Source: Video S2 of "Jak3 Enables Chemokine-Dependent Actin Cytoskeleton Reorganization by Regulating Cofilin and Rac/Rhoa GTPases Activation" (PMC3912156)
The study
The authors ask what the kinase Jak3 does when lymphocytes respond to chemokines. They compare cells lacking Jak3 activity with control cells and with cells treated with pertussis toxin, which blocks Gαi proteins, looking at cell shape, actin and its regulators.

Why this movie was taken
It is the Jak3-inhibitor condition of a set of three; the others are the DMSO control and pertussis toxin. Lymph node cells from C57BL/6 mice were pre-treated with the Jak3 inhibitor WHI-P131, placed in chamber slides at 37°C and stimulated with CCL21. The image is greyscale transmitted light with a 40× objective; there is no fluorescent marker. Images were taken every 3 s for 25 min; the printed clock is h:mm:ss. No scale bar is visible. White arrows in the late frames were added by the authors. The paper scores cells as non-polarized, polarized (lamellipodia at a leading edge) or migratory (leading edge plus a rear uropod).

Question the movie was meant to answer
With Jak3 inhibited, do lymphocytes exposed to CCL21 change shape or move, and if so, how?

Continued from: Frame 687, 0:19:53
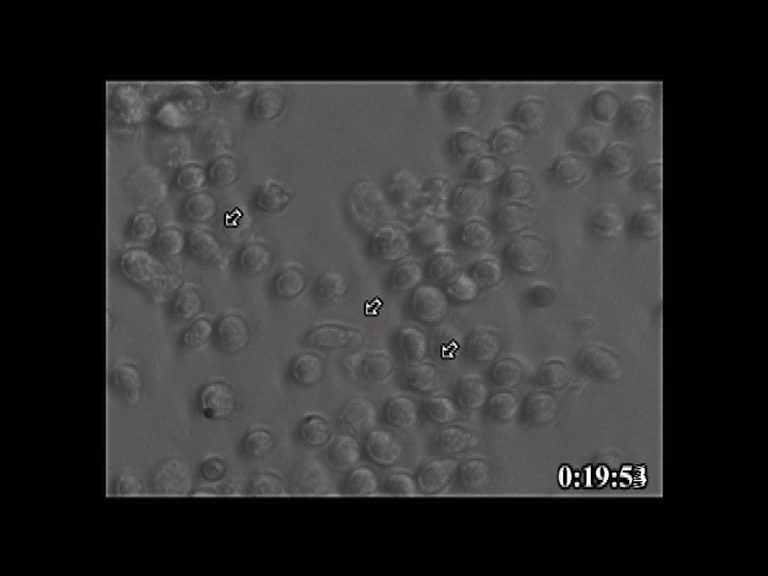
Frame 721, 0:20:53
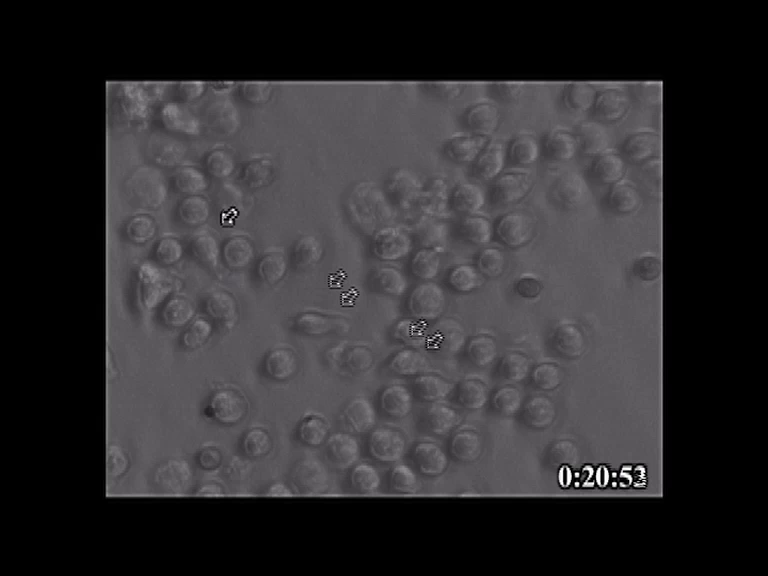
The best candidate now has the outline of a polarized cell, though not the behaviour of a migrating one. The arrow-tracked lymphocyte below the central group shortens slightly to about 20:28, lengthens again by 20:45, and ends with a broad front and a narrow trailing end. After its earlier full stretches, repeated actomyosin contraction remains the likeliest cause. The cell shifts no further than its drifting round neighbours, so weak traction or adhesion could explain shape change without progress.

The arrow-tracked cell near the macrophage-like cell extends its knob into a tapered tail that lasts about a minute while it barely moves; a uropod or an adhesive tether would both fit. The lower-group arrow-tracked cell also lengthens, whereas an elongated cell at that group's free edge rounds up. Most lymphocytes stay round, while the lone anchored one remains oblong and waisted. The macrophage-like cell rounds up, then spreads raggedly again.

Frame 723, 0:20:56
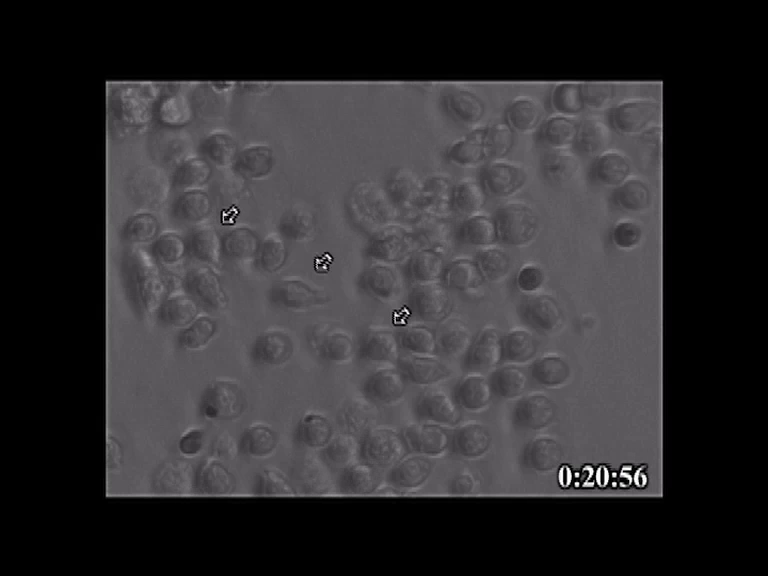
The lymphocyte below the central group still looks polarized while being carried along. It has a broad body and one narrow tail roughly trailing its drift, and its elongation is recognisable on both sides of what appears to be a cut in the recording. The tail resembles a uropod, perhaps from actomyosin contraction, although a tether remains possible and I see no clear lamellipodium opposite.

Loose cells jump about half to one diameter together while the granular cluster and several lymphocytes stay put. The clock advances only about 3 s, but the cells' ordinary steps before and after are far smaller, so time was probably lost here rather than the cells surging or crawling. A simultaneous focus change makes new internal texture unreliable.

The arrow-tracked cell beside the macrophage-like cell barely moves and keeps a weak taper, and a neighbour there is pear-shaped with its own narrow tail. The lower-group arrow-tracked cell looks plumper. The macrophage-like cell has a long, tapered footprint. Because these are states before and after a gap of unknown length, they show that elongated shapes persist, not how fast they changed. Shape change continues without demonstrable migration.

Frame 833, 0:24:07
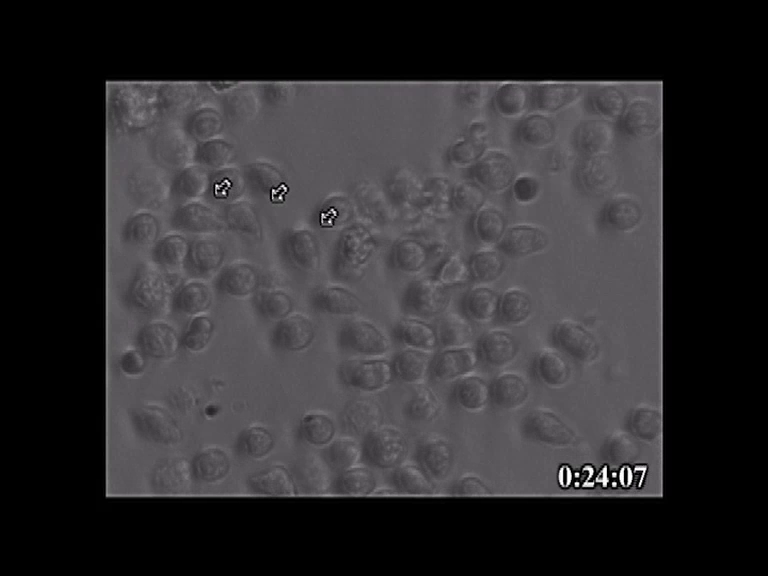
Elongation is now spread across more lymphocytes, so under the inhibitor CCL21-exposed cells probably keep a partial, delayed ability to reshape their cortex; other causes of these shapes remain possible. Several cells in open space are pear-shaped or oblong, some already so as they drift into view, and several narrow ends trail the drift as uropods or tethers would. The arrow-tracked tailed cell stretches into a wavy form by about 22:00, shortens to a pear, then tapers again by 23:36, extending its earlier cycles and probably reflecting repeated actomyosin contraction.

The cell tracked by the lower arrow is the best hint of crawling so far. It becomes tapered as it travels about three diameters, somewhat more than the two to nearly three of nearby round cells. Uneven drift could explain that excess, and I see no clear lamellipodium opposite a uropod.

A large anchored lymphocyte that had sat against a dark particle for some 20 minutes moves off at about 22:35 and joins the drift. The particle was on the glass before the cell arrived and stays there, so the cell did not shed it; its attachment was reversible. Overall, the cells fit weak polarization without proven migration; assigning that deficit to Jak3 needs the DMSO comparison.

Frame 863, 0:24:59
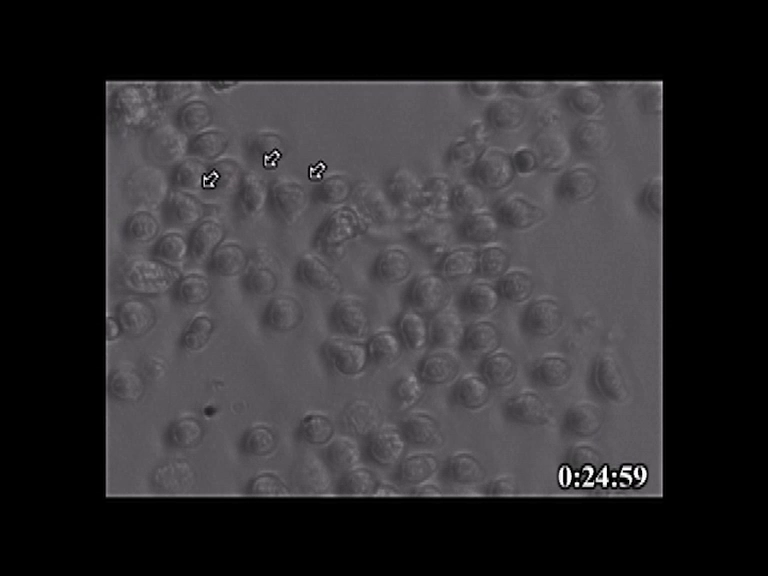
At least one lymphocyte may now crawl, so under the inhibitor CCL21-exposed cells could retain a late, partial ability to migrate. The cell tracked by the rightmost arrow moves about one and a third diameters in 52 s, roughly twice as far as the cells nearest it, with a broad front and a narrow rear trailing its path. That pairing fits actin-driven advance with a uropod-like, myosin-contracted rear, and it strengthens last note's hint. Its speed alone is not decisive, because some loose cells near the field's edges are carried just as far in the same time, and a lamellipodium is not resolved.

The middle arrow's cell goes from triangular to rounder to a narrow oval, and the left arrow's cell draws out a small tail, but both move about as far as the drift. A hazy elongated cell above them rounds up. The lone anchored lymphocyte is still oblong and waisted in its original place. Most lymphocytes stay round or weakly elongated as the movie ends. Whether this is fewer or slower than normal, and whether Gαi is involved, depends on the DMSO and pertussis toxin movies.

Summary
Naive lymphocytes carry CCR7. In other work, CCL21 acting through CCR7 and Gαi drives actin protrusion at the front and myosin contraction at the rear, and CCL21 also induces Jak3 phosphorylation in T cells (PMC2738966). Here, with WHI-P131, nearly all lymphocytes began round (0:07). For about ten minutes they were mostly carried by fluid along shared paths, flattening where packed and rounding when freed. Tapers and spindles appeared (5:05, 9:35) but usually reversed within about a minute. A lone anchored cell, touching nothing, slowly changed from circular to oval by 10:27 and stayed oblong.

From roughly 11 minutes, more cells elongated in open space. One kept a rounded body leading and a narrow tail trailing for over a minute (about 10:40 to 12:20). Another stretched and shortened repeatedly, most clearly between 17 and 24 minutes, probably through actomyosin contraction, while travelling about as far as its neighbours. By 24:59 many cells were pear-shaped or oblong. The inhibited cells therefore probably kept late, weak cortical remodelling, but effective traction was rarely evident. Drift, a focus change and two apparent cuts in the recording (after 10:27 and 20:53) limit this reading.

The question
With the inhibitor, most lymphocytes stay non-polarized early (0:07, 5:05), so there is no prompt, widespread response to CCL21. Some later elongate (9:35, 19:53, 24:59), a few with a uropod-like tail but none with a resolved lamellipodium. Most displacement is shared drift; one tailed cell may have crawled between 24:07 and 24:59, moving about twice as far as its nearest neighbours. In the DMSO control movie many lymphocytes are already tapered or elongated between about 5 and 9 minutes, whereas with pertussis toxin nearly all stay round to the end. Loose cells drift together in all three movies, so shape is the safer readout. The inhibitor movie lies between: shape change is delayed and reduced, not abolished, while Gαi block nearly abolishes it. With one movie per condition and different optics and cell density, this is a comparison by eye, and a drug effect cannot by itself be assigned to Jak3.

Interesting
1. Some lymphocytes polarize or cycle without clear progress. Contraction may be uncoupled from adhesion: in other work, naive T cells responding to CCL21 adhere only intermittently even on ICAM-1, and mild flow washes them away when they let go (PMC10562802). Moderately sure of the shapes, unsure of the cause. Test with blebbistatin, and with ICAM-1 coating or confinement under stopped flow.

2. Elongation comes late and only in some cells. This could reflect partial inhibition or different T- and B-cell responses; slow CCL21 spread is less attractive because control cells elongate sooner, though each chamber was stimulated separately. The lone anchored lymphocyte is the cleanest example: it is near circular until about 4:30, oval by 10:27 and waisted soon after, all in one place, so neither drift nor compression explains it. Test with a dose series, Jak3-deficient cells, subset labels and unstimulated controls.

3. A dark particle lies on the glass from 0:07. A drifting large lymphocyte stops against it at about 2:35, stays some 20 minutes and leaves at about 22:35. Local, reversible adhesion could have held the cell. Low confidence in the cause; test with integrin blockade and interference reflection microscopy.

